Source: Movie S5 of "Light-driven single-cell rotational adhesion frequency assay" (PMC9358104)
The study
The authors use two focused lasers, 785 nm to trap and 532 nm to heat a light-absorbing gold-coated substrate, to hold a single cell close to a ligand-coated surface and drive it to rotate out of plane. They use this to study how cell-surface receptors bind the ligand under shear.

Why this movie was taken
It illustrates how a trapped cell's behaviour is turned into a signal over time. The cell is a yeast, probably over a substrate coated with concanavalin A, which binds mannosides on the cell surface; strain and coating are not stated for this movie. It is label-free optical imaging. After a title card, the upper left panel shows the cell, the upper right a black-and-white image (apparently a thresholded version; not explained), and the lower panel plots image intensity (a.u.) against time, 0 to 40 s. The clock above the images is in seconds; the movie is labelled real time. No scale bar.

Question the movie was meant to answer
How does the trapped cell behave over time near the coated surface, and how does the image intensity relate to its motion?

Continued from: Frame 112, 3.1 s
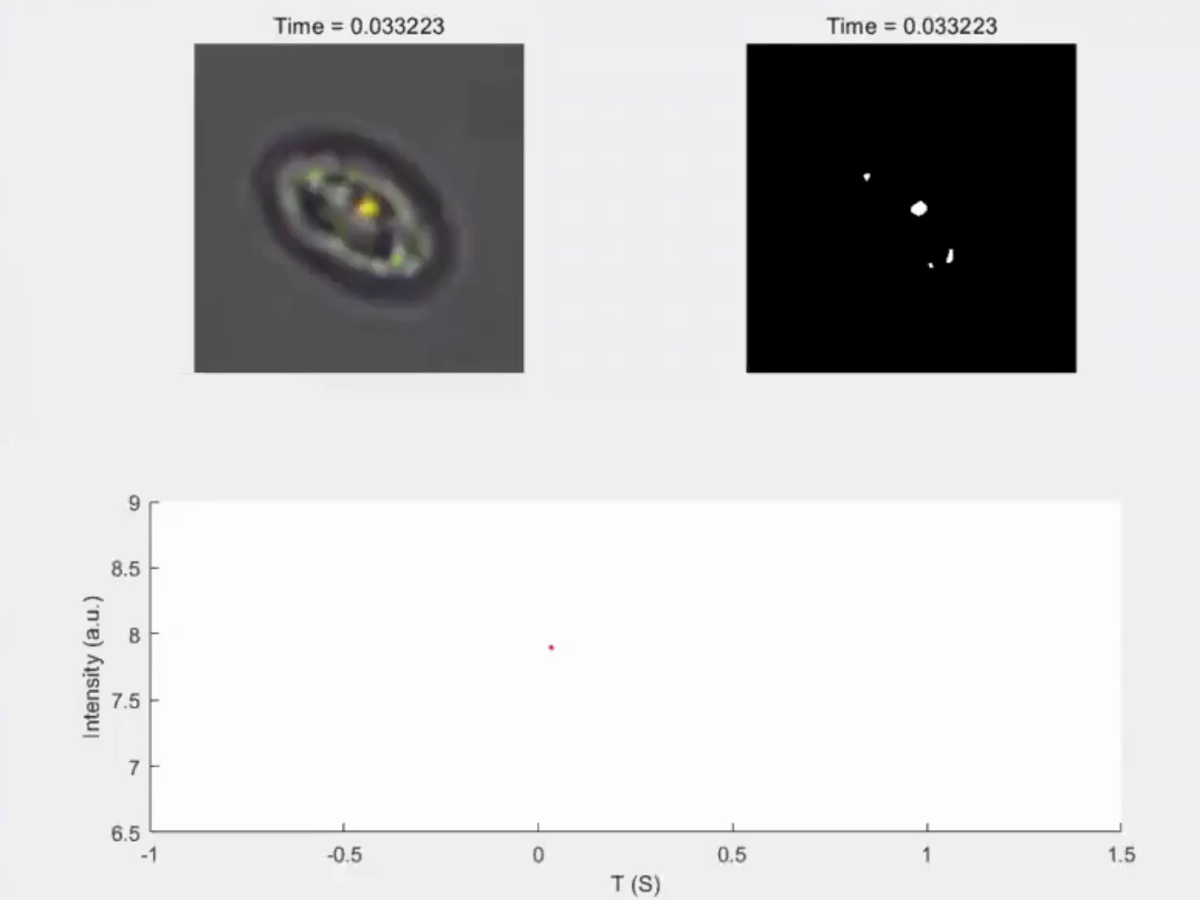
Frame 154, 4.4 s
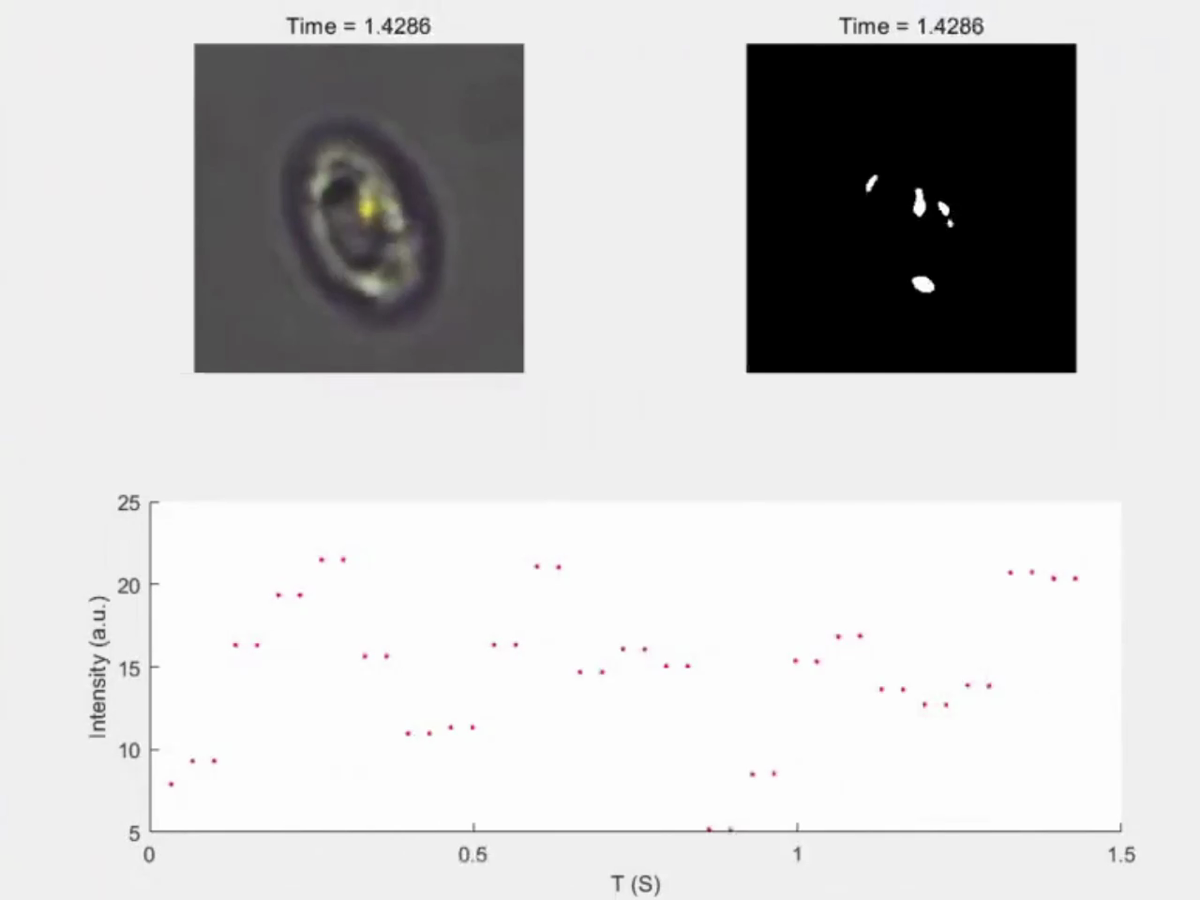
The yeast is moving freely: within about 1.4 s of its own clock its internal bright pattern repeatedly rearranges while its outline stays elongated. That fits rolling about the long axis, rather than end-over-end tumbling, with different refractile contents and wall regions coming into view. The long axis also swings by roughly 30° in the image plane, a slower turn that a firmly tethered wall should resist. Any mannose-lectin bonds are therefore probably too few or too brief to hold the cell against the drive.

The compact bright spot keeps nearly the same place as the cell turns around it, so it is more likely laser light at the trap than an organelle. Intensity varies irregularly between about 5 and 21, higher when more bright patches pass the threshold, so it reports changing internal optics. Its values arrive in pairs, suggesting only about 15 distinct images per second, and its uneven peaks cannot yet be counted as turns.

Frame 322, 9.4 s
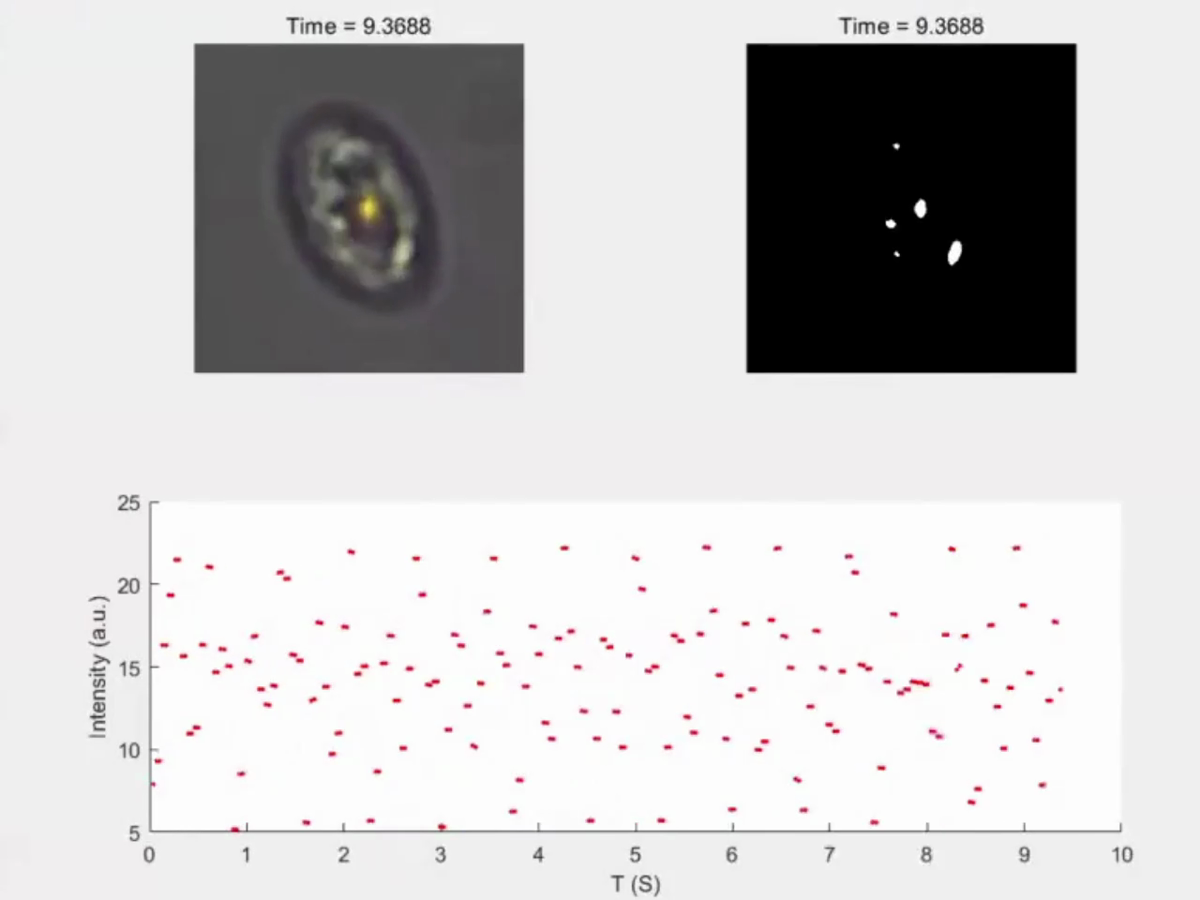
The yeast settles into steady rotation, then appears to stall once, briefly. Its intensity cycles, mostly between about 5 and 22, now recur every 0.73 s or so by its clock, correcting the earlier view that the peaks were too uneven to count. The internal bright pattern returns after one cycle at least as closely as after two, and looks quite different half a cycle away, so each cycle is one full turn, about 1.4 turns per second. The long axis stays similarly tilted and equally long while the contents rearrange, as in a roll about that axis.

Between about 7.7 and 8.0 s the signal levels near 14, and the next peak arrives about 0.3 s late, as expected if rotation paused and then resumed. A few mannose-lectin bonds may have held the wall until they broke; a lapse in drive or altered drag near the surface could do the same. The clock outruns playback by roughly 1.6-fold, so dwell times should be read from it, not the screen.

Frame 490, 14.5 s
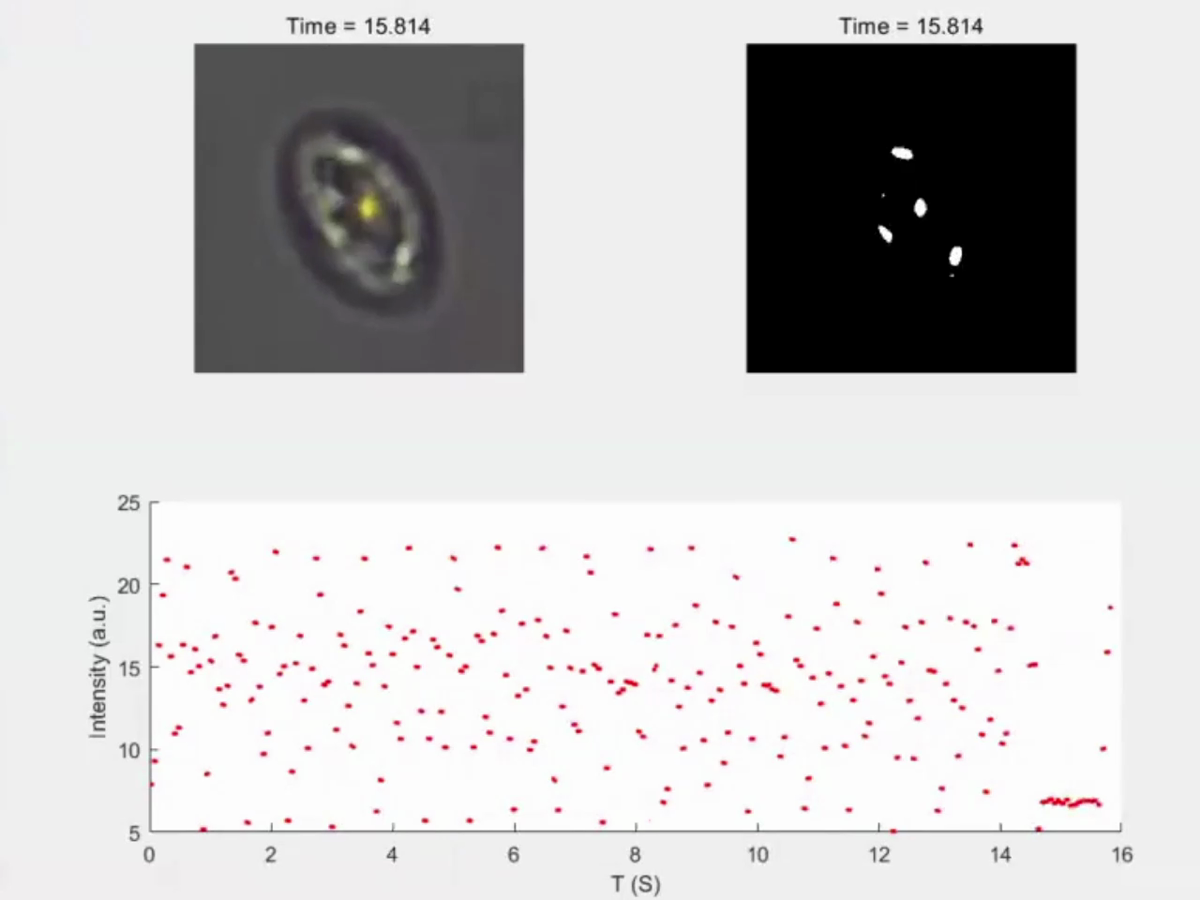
The yeast keeps rolling at about 0.7 s per cycle, then is held for much longer than before and breaks free. From about 14.7 to 15.6 s on its clock, intensity stays flat near 6.8, longer than a whole normal cycle; it then climbs to about 18.6 as the internal pattern rearranges. The arrest comes in steps, with short holds near 21 and 15 just before, as if the wall caught and slipped before enough mannose-lectin bonds formed to resist the drive. The quiet trace fits firm tethering. The spot at mid-cell persists during the hold, arguing against complete loss of light, but weaker 532 nm drive cannot be excluded.

A shorter pause at about 10.1-10.3 s repeats the 7.7-8.0 s one: both sit near 14, at a similar point in the cycle. That suggests a stickier wall patch or a shape that resists turning there. The long hold occurs at a different phase, so more than one patch can probably bind.

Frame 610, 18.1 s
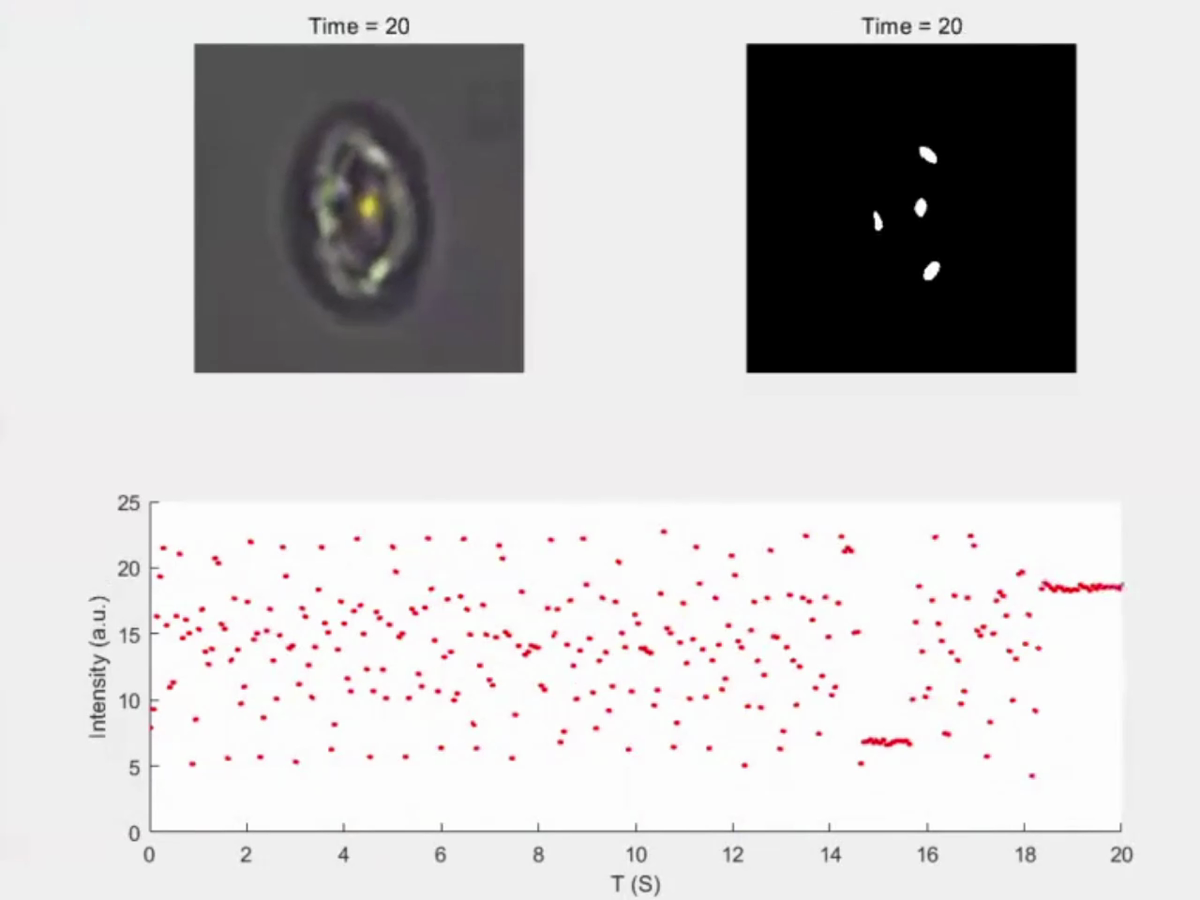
The yeast resumes rolling, then stops with a different face of its wall toward the surface than in the 14.7 s hold, and stays stopped. After breaking free it makes about three less regular cycles, with minima near 16.4, 17.2 and 18.2 s on its clock, slower than the earlier 0.73 s. From about 18.4 to 20 s intensity then holds near 18.5, already longer than the previous arrest, and the same internal bright patches persist.

The arrested cell is not motionless: between 18.7 and 20 s those patches and the long axis turn together by roughly 20° in the image plane, around the steady central spot. This corrects the earlier equation of a quiet trace with firm tethering: a flat trace reports arrested roll and misses in-plane pivoting. A small bonded patch under mid-cell could act as a swivel, but a trapped cell whose rolling drive failed might also pivot.

The arrested orientation lies only some 10-40° of roll from those of the brief pauses near 7.8 and 10.2 s, and the cell already lingered there for about 0.2 s at 17.4-17.6 s. That fits a stickier stretch of wall, or a shape that resists turning there. The same pattern passed without stopping at 15.8 s, so chance bonding probably matters too.

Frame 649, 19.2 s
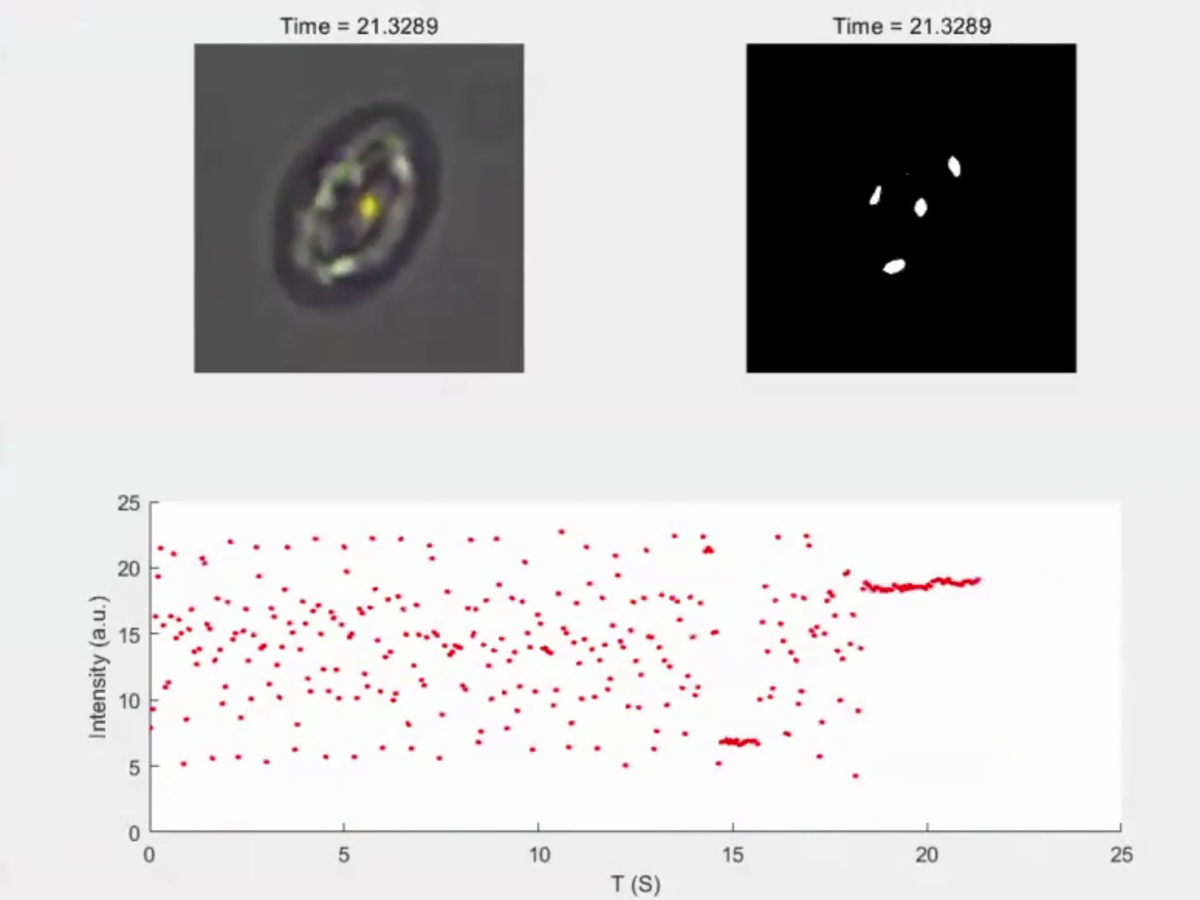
The yeast's roll stays arrested while it keeps swivelling in the image plane. The hold, begun near 18.4 s on its clock, now lasts about 3 s, some four normal cycles, with the same bright patches in view. Those patches swing together by a further 30° or so around the central spot, mostly before 20.9 s, and keep nearly constant distances from it, so the cell is turning rigidly rather than rolling or rearranging its contents.

The pivot coincides with the presumed trap spot, so any mannose-lectin contact is probably compact and close beneath it; bonds spread along the wall should resist swivelling. The trap alone could also set that pivot. Thermal motion of a typical 5 µm yeast would give roughly 10° over this time, so a residual optical or flow torque probably still acts, making complete loss of drive less likely. Intensity edges only from 18.5 to 19, again nearly blind to this motion.

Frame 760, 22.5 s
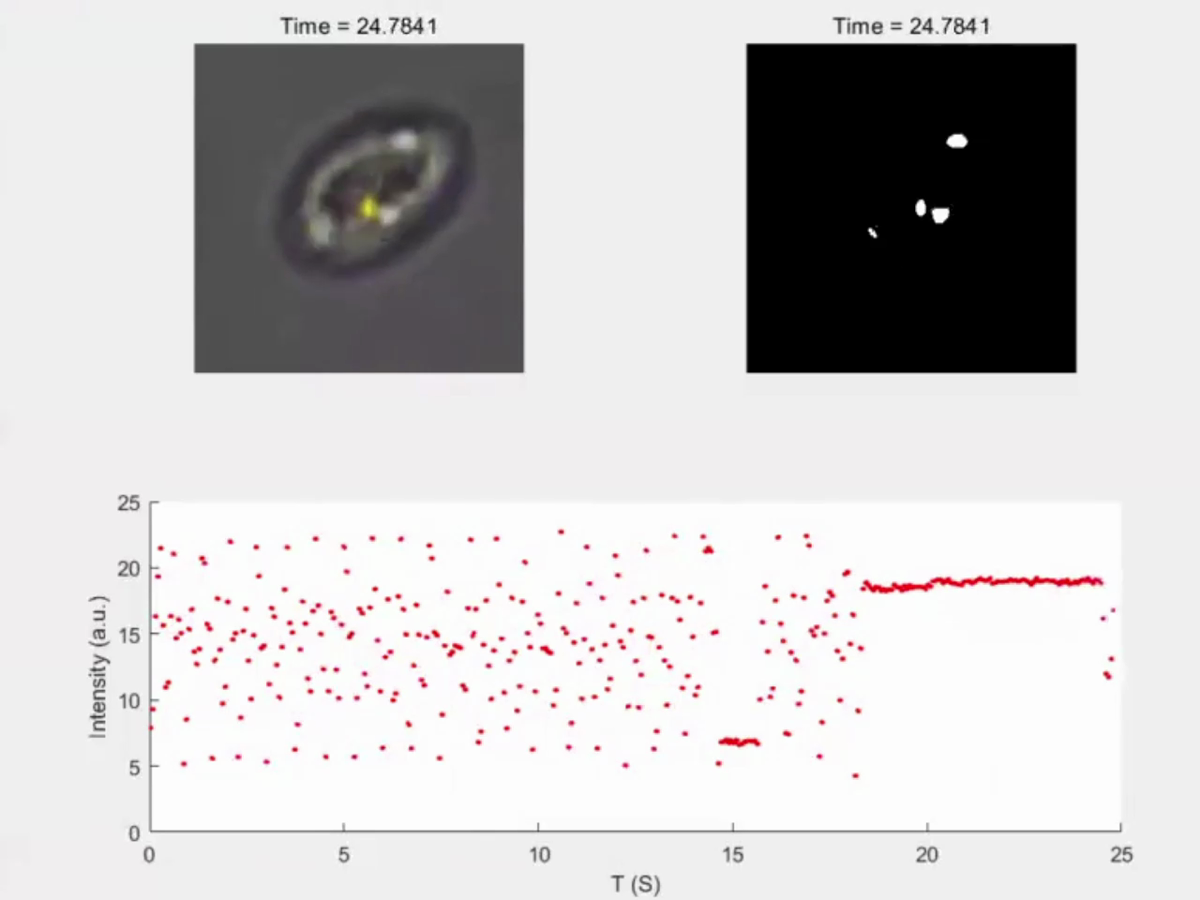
The yeast breaks free after its longest hold and starts to rotate again. The arrest ran from about 18.4 to 24.5 s on its clock, roughly 6 s or eight normal cycles. Until about 23.9 s the cell swivelled only some 7° more, within thermal range, but it then pivoted one way by roughly 24° in 0.7 s. Through nearly all of this its bright patches kept their spacing and intensity stayed near 19. Only at the end did the patches rearrange, intensity falling to about 12 within roughly 0.2 s and rising to 17, while the long axis began to swing back and the body shifted relative to the steady central spot.

Roll was released abruptly, with no slow creep beforehand, which fits a cluster of mannose-lectin bonds sharing the load: as some break, the rest carry more and soon fail. The pivot just before suggests that a torque was still acting and that resistance to twisting weakened first, though the trap could also have turned the cell. Restored 532 nm drive would look similar. The main holds lasted about 0.3, 0.9 and 6 s, too few to tell strengthening adhesion from chance.

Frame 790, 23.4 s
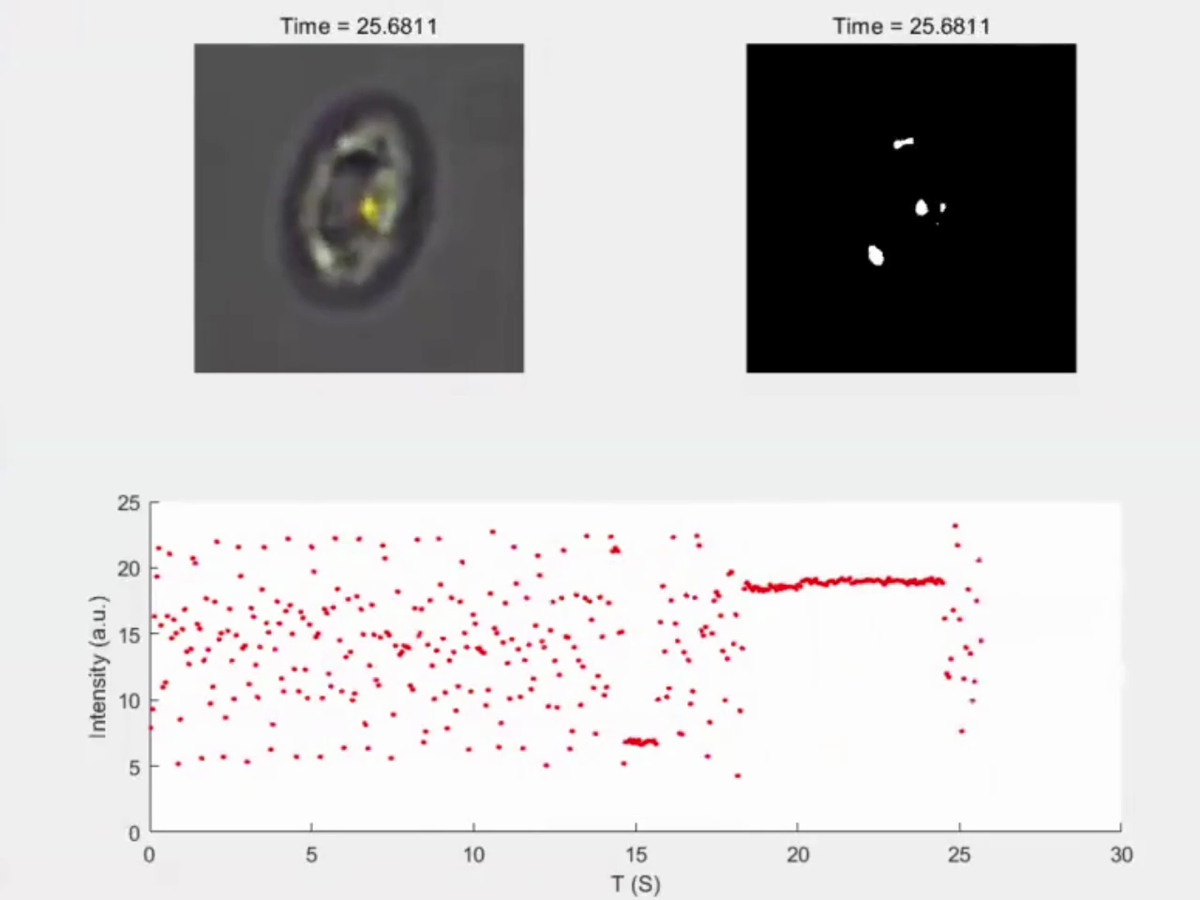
The yeast is freely rolling again, with no new hold. Its internal bright patches keep rearranging inside a still elongated outline, as in a roll about the long axis. Intensity swings from about 23 to 8 and back to 21, with a smaller peak between. The two tallest peaks, near 24.87 and 25.60 s, are about 0.73 s apart, matching the earlier steady cycle. One interval is little evidence, but it suggests the drive is intact and few mannose-lectin bonds now add drag.

The long axis also swings by nearly 40° in the image plane, about 30° of it within the first half second, and the cell shifts so that the steady central spot lies nearer one side. The swing runs opposite to the pivot that preceded release and about twice as fast, as if a tether had been lost and the cell were realigning with the drive. It need not report a tether, however: in the study's movie of a continuously rotating cell, the long axis also swings by about 40° in under a second while the roll never stops.

The clock and playback advance almost equally here, so the earlier 1.6-fold ratio is not constant.

